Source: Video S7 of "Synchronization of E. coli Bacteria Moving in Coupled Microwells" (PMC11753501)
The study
The authors trap single swimming E. coli cells in small circular wells moulded in PDMS (a transparent silicone), track their positions over time, and compare wells of different sizes and layouts, including wells with or without a connecting microchannel. The strain is delta CheA, a smooth-swimming mutant.

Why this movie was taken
It films a pair of cells in two adjacent microcavities of the same size, one cell in each, without a microchannel joining them. The stated cavity diameter is 8 µm and the depth in this type of array is 2.5 µm. Imaging is label-free transmitted light through a 100× oil objective (called phase contrast in the main text, bright-field in the methods), at 30 °C; there is no fluorescent marker. The two cavities lie side by side in one field of view. Scale bar 2 µm. No clock is printed; recordings in the study typically used one frame every 0.23 s for about 2 min, but the interval and playback speed of this file are not stated.

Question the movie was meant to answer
How does each cell move within its cavity, and how, if at all, do the movements of the two cells relate to each other over time?

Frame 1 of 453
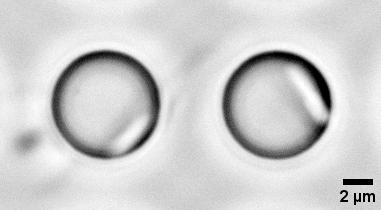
Each cavity holds one E. coli cell driven by rotary flagellar motors, which are powered by ion flow across the inner membrane. In wild-type cells the kinase CheA phosphorylates CheY, and CheY-P makes motors switch to clockwise rotation, which opens the flagellar bundle and tumbles the cell. Without CheA, the motors stay counterclockwise, so the bundle keeps pushing and the cell has no chemotactic means of steering. Any turning should therefore come mainly from walls, hydrodynamics and noise. A smooth swimmer that meets a concave wall generally keeps pressing against it and slides along, so sustained circling is expected. The experiment asks whether each cell does this, and whether two cells separated by about 4 µm of solid PDMS, with no channel for fluid exchange, move independently.

At the start, both cells already lie against their walls, leaving the cavity centres empty. The left-hand cell, a little under 4 µm long, sits at roughly five o'clock; the right-hand one, about 4.5 µm, sits at about two o'clock. Each rod is too straight and rigid to follow the curve and spans it like a chord. In the right cell the two poles differ: the lower one touches the wall while the upper one lies about 1 µm further in. Flagella are unresolved here, so one frame cannot show which pole leads, the swimming direction, or whether either cell is stuck.

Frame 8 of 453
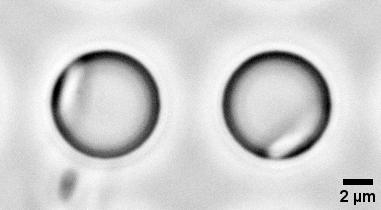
Both cells are swimming along their walls, so neither is stuck, and both travel clockwise as seen here. The left-hand cell goes from about five o'clock through the bottom to ten o'clock, and the right-hand cell from about two to five. The leading pole is now identifiable in each: presumably the bundle pushes from behind while the wall keeps turning the body.

The left cell covers roughly 155°, nearly twice the right cell's 80-85°, so sharing a direction has not locked their phases. A shared direction could simply reflect chance or the bundle's fixed handedness: near a flat surface, E. coli body and flagella counter-rotate and bend the path one way; non-tumbling mutants circle clockwise near a solid boundary (PMC4438609).

The left cell's trailing pole swings inward in frames 2 and 3, to about 2 µm from the centre, while its nose stays at the wall. The body briefly appears short and blurred before realigning, probably because it tilts within the 2.5 µm depth, although an outside bacterium close to that stretch of wall adds to the blur. The right cell's trailing pole also starts inward, and that cell is slow at first and then faster. The speed difference between the cells could reflect motor output or drag.

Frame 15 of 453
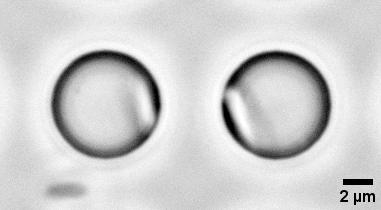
Both cells keep circling clockwise along their walls, as expected if counterclockwise-turning bundles push continuously and the concave wall keeps redirecting the body. The left cell goes from about ten o'clock over the top to three, roughly 155-160°. The right cell goes from about five through the bottom to nearly nine, roughly 95-100°. Both advance fairly steadily, near 22° and 14° per frame, so the right cell's earlier slow start has not recurred. The left cell also keeps its full length and alignment this time, so its earlier tilt was transient.

Because the left cell is faster, its phase lead grows from about 130° to 195°. That drift argues against locking so far. At the end the cells flank the shared PDMS partition, moving in opposite directions there without an obvious change of speed or direction, although one approach cannot exclude weak coupling.

The rod outside the cavities, probably a third bacterium, turns and shows different aspects while staying within about 1 µm. If it is the rod seen beside the left cavity in frame 1, it had already moved several micrometres, so it is probably a swimmer lingering there rather than an attached cell.

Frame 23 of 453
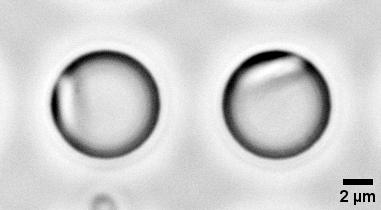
Both bundles keep driving their cells clockwise along the walls, and neither cell advances perfectly evenly. The left cell sweeps from three o'clock through the bottom to nine, about 183° at a mean of 23° per frame, close to its earlier rate. Most of its steps are near 20-22°, with one of about 34°. The right cell advances only about 100°, from nearly nine to just before twelve, with single steps of only about 8-9° among others near 15°.

Over this stretch the right cell's trailing pole moves inward while its leading pole stays near the wall. Its bundle is probably pushing the nose more directly into the PDMS, which could waste thrust. However, one short step comes before the pole is far in, and the cell speeds up again while the pole is still inward, so posture is at best a weak explanation. The left cell's long step comes just after the cells pass beside the partition, when the right cell has just made a short one, but a single coincidence is not evidence of coupling. The left cell's lead grows to about 275°, again without locking.

The outside bacterium moves on by roughly 2.5 µm and then appears nearly end-on, so it is probably a mobile swimmer.

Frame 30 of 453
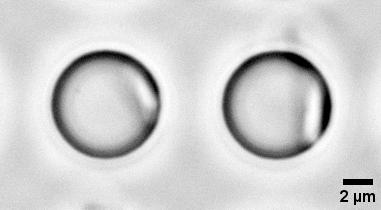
Both bundles keep their cells circling clockwise, and the left cell is now close to lapping the right one. It sweeps from nine o'clock over the top to past two, about 155-160° at roughly 22° per frame, matching its earlier mean. The right cell goes from just before twelve to past three, some 105-115°. The left cell now trails by only about 25-30°, so the two look nearly in phase, but this is expected when a faster rotor catches a slower one and is not evidence of locking.

The right cell slows again for about one frame near two o'clock, to about 5-7°, nose at the wall and trailing pole inward. Its trailing pole was just as far inward during the faster steps before and after, so the inward posture is not what slows it. A momentary change in wall friction or thrust is possible. Because it happens on the side away from the shared partition, the neighbour's proximity is a less likely trigger.

The left cell ends fainter but at about its usual length, so a small change of depth or focus is likelier than a strong tilt.

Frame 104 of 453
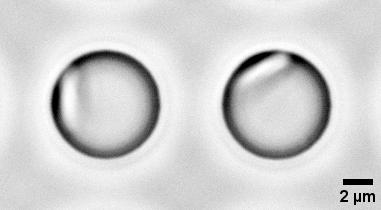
Both cells are still circling clockwise along their walls, in the same state as before. Their leading poles stay at the wall and advance in every frame, so the bundles have delivered lasting thrust with no reversal or escape. Across the interval the left cell makes about 4.6 turns, at 22° per frame, and the right about 2.7, at 13°, so their speed difference persists. The left cell overtakes its neighbour twice, near five o'clock (about frame 33) and near seven (about frame 66), and ends about 305° ahead. Passing twice without pausing argues against locking and favours two independent rotors, although weak coupling cannot be excluded. The left cell's gain does almost stop for four frames from frame 76, but the cells are then about 70° apart, so such lulls need no meeting of the two.

The right cell's trailing pole repeatedly sits inward while its nose presses the wall, yet its progress is fairly even. The left cell travels in the same posture, so nose-in travel looks like the normal geometry of a rod pushed along this wall.

A blurred bacterium, probably one swimmer outside, crosses the left cavity's outline in a different plane at roughly 2 µm per frame. The trapped cell keeps circling, so any disturbance was too small to redirect it.

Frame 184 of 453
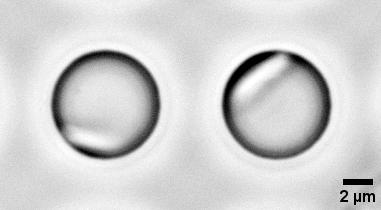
Both cells remain smooth-swimming wall circlers, still clockwise, with no reversal and the leading pole at the wall in every frame. Across the interval the left cell makes about 4.8 turns at 21-22° per frame, while the longer right cell makes about 3.0 at 13.5°. These rates match earlier values, so motor output and drag have probably changed little.

The overtaking near frame 153 tests locking well: both cells lie between nine and eleven o'clock with their bodies nearly parallel. Coupled rotors might linger there, but the left cell is about 30° ahead by frame 157 and reaches roughly 235° by the end, favouring independent motion.

Just afterwards, around frames 158-160, the left cell's trailing pole swings to about 2 µm from the cavity centre, its body turns about 40° off the wall direction and looks short, and its leading pole slows to about 11-14° in several steps. It realigns by frame 161. Probably a fluctuation tipped its body inward while the wall still held its nose.

The right cell is again uneven, with short steps near one and three o'clock and longer ones beside the partition at nine. Since it earlier took short steps near nine, slowing has no fixed site. A blurred outside bacterium lingers nearby during the short steps; influence cannot be excluded, but fluctuating wall friction or thrust seems likelier.

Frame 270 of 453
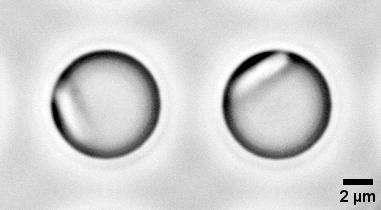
Both cells remain in the same state, clockwise wall circlers with no reversal or escape, so their bundles probably still deliver nearly constant thrust. Across the interval the left cell makes just over 5.1 turns at about 21.5° per frame and the right about 3.0 at 12.5°, close to earlier rates. The left cell overtakes twice, near half past five (about frame 198) and near nine o'clock (about frame 236), and ends about 290° ahead, so drift continues. The right cell is back near its earlier position, but its neighbour is about 55° from where it was, again favouring independent rotors.

Near frames 262-265 both cells flank the partition together, moving oppositely; the left keeps its pace, and the right's leading pole advances by 7-18° per frame, its usual scatter, so the encounter leaves no clear mark on either cell.

Both cells look dimmer between about four and seven o'clock, but neither is shorter there: the left stays near 3.9 µm and the right near 4.6 µm. Because both dim at the same side of their wells, where the wall's own dark edge is also weaker, uneven optical contrast is a likelier cause than a tilt imposed by the wall or floor.

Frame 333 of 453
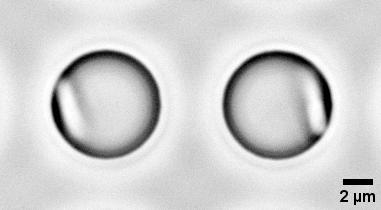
Both cells remain in the same state: their bundles still drive them clockwise along the walls, with no reversal and with the leading poles at the wall throughout. Across the interval the left cell makes about 4.0 turns at 23° per frame, and the right about 2.3 at 13°. Motor output and drag have therefore probably stayed nearly constant.

The left cell overtakes the right near three o'clock (about frame 277) and again near six (about frame 313) without lingering in phase, and ends almost half a turn ahead. It is also back near its earlier nine o'clock position while its neighbour is about 110-115° from where it was, again favouring independent rotors over locking.

In frames 314-316, between about seven and nine o'clock, the left cell turns faint and then looks like a short spot about 2 µm long, before regaining most of its length in frame 317. An outside swimmer passes the same stretch of wall in frames 312-315 and may distort the image, but it has gone below the well when the cell looks shortest. A brief strong tilt in depth with defocus is therefore likely, and the cell keeps its mean pace through it. Other blurred swimmers pass over the right cavity around frames 325-329 without slowing its cell noticeably, so they are a less likely cause of its earlier slow spells.

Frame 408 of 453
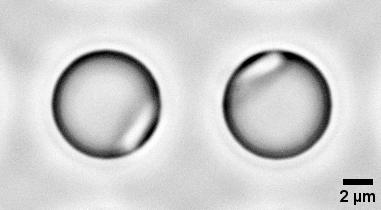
Both cells remain wall circlers, still turning clockwise with no reversal or escape, so their bundles probably keep supplying steady thrust. Across the interval the left cell makes about 4.6 turns at 22° per frame and the right about 2.7 at 13°, as before.

The left cell draws level near twelve o'clock (about frame 352) and again near five (about frame 392), where the two bodies lie parallel. At the second meeting its gain briefly falls to about 4° per frame, close to measurement error, but within four frames it is about 40° ahead and it ends near 150°. A similar lull around frame 76 came when the cells were far from in phase, so this one is probably ordinary scatter. The cells therefore do not lock, although a weak, passing interaction cannot be excluded.

In frames 383-387 the left cell swings its trailing pole to about 2 µm from the centre, with its body up to 40° off the wall direction and faint at first, while its nose rounds the wall from eleven o'clock to past one at nearly its usual pace. It is back along the wall by frame 389, so a large inward swing need not slow it. The right cell ends about 4.0 µm long instead of its usual 4.6-4.7 µm. A modest tilt within the 2.5 µm depth could give much of that, with the trailing end also fading out of focus.

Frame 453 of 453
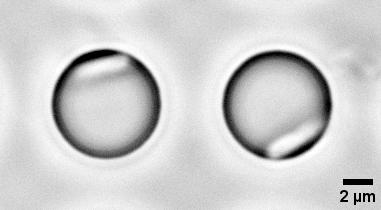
Both cells end as they began, smooth swimmers pressed to their walls and circling clockwise, with no reversal or escape, as expected when motors without CheA input keep the bundle pushing. Across the interval the left cell makes about 2.7 turns at 21° per frame, and the right just under 1.5 at about 12°, slightly slower than before.

The left cell overtakes near nine o'clock (about frame 432), gaining roughly 13° per frame there instead of lingering, and finishes about 205° ahead. The brief slowing of its gain at the previous overtaking was therefore not repeated, and overtakings have no fixed site. This favours two independent rotors. Their shared direction remains compatible with bundle handedness or chance, which one pair cannot separate.

The right cell regains its full length. The left tips inward again near four o'clock in frames 424-425, with its trailing pole about 2 µm from the centre and its body short and blurred, and two neighbouring steps of its nose shrink to about 10-14°. By frame 427 it is full length and back along the wall, and it looks fuller on the next pass, supporting reversible tilt and defocus.

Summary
Each trapped cell is a smooth swimmer. Without CheA its motors should not switch to tumbling, so the flagellar bundle (not visible here) presumably pushes continuously while the concave PDMS wall keeps turning the body. Both cells lie against their walls in frame 1, and both circle clockwise through frame 453; the leading pole stays at the wall and advances in every frame, with no reversal, lasting stop or escape. The left cell completes about 27.6 turns, averaging 22° per frame, and the right about 16.2 turns at 13°. The right cell is the longer, about 4.6 µm against 3.9 µm. Turns take 16.4 ± 0.9 and 27.7 ± 1.2 frames. If frames are 0.23 s apart, which this file does not state, the movie lasts about 104 s, with turns of roughly 3.8 and 6.4 s. Both cells travel nose to the wall with the trailing pole further in. Single steps fluctuate by about 4-5°, but short steps do not persist, and neither cell's mean rate changes much.

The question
Each cell follows its wall in sustained clockwise circles, and the two share a direction but not a rhythm. The left cell overtakes the right 11 times, at varying places. Its mean gain of 9° per frame is the same, within error, whether the cells are in phase or opposite, so their phase difference visits all values almost evenly. Frames 23 and 104 show nearly the same pair of positions, as about five left turns fit three right turns, but by frame 333 that match has gone. Step-to-step changes in the two cells are uncorrelated. By contrast, in the study's two movies of wells joined by a microchannel the phase difference holds for long stretches. The movie answers both parts: motion is steady wall-following, and the pair shows no locking. Coupling is not excluded, but any smooth dependence of the gain on phase must be small, below about 1° per frame.

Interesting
1. The longer cell circles more slowly, by a factor of 1.7. It is only about 20% longer, and its nose meets the wall only slightly more steeply (about 44° against 41°), so drag and geometry probably explain only part of this; motor output or flagellar number is a likely contributor. This is a guess from two cells. Test: measure speed against length and flagellar number across many wells, or lengthen cells with cephalexin, tracking free-swimming speed as a control for motor output.

2. Both cells keep one handedness. The single cell in another 8 µm well of the study, and both cells in each of the two connected pairs, also circle clockwise, so chance is less likely than this pair alone suggests. Non-tumbling E. coli are known to circle clockwise near a solid boundary (PMC4438609), which makes counter-rotation of body and bundle near the floor or lid a plausible selector. Confidence is moderate, because the published movies may have been chosen. Test: count directions in many isolated wells, vary depth and lid material, and establish the viewing orientation.

3. The left cell repeatedly tips its trailing pole inward for a few frames (2-3, 159-160, 383-387 and 424-425) and once looks nearly end-on (316), then realigns. Short nose steps accompany some tips but not others, and across the movie posture does not predict speed. Brief tilt with defocus is likely; what triggers it is unknown. Test: image labelled flagella and bodies quickly in three dimensions, and compare wall coatings.

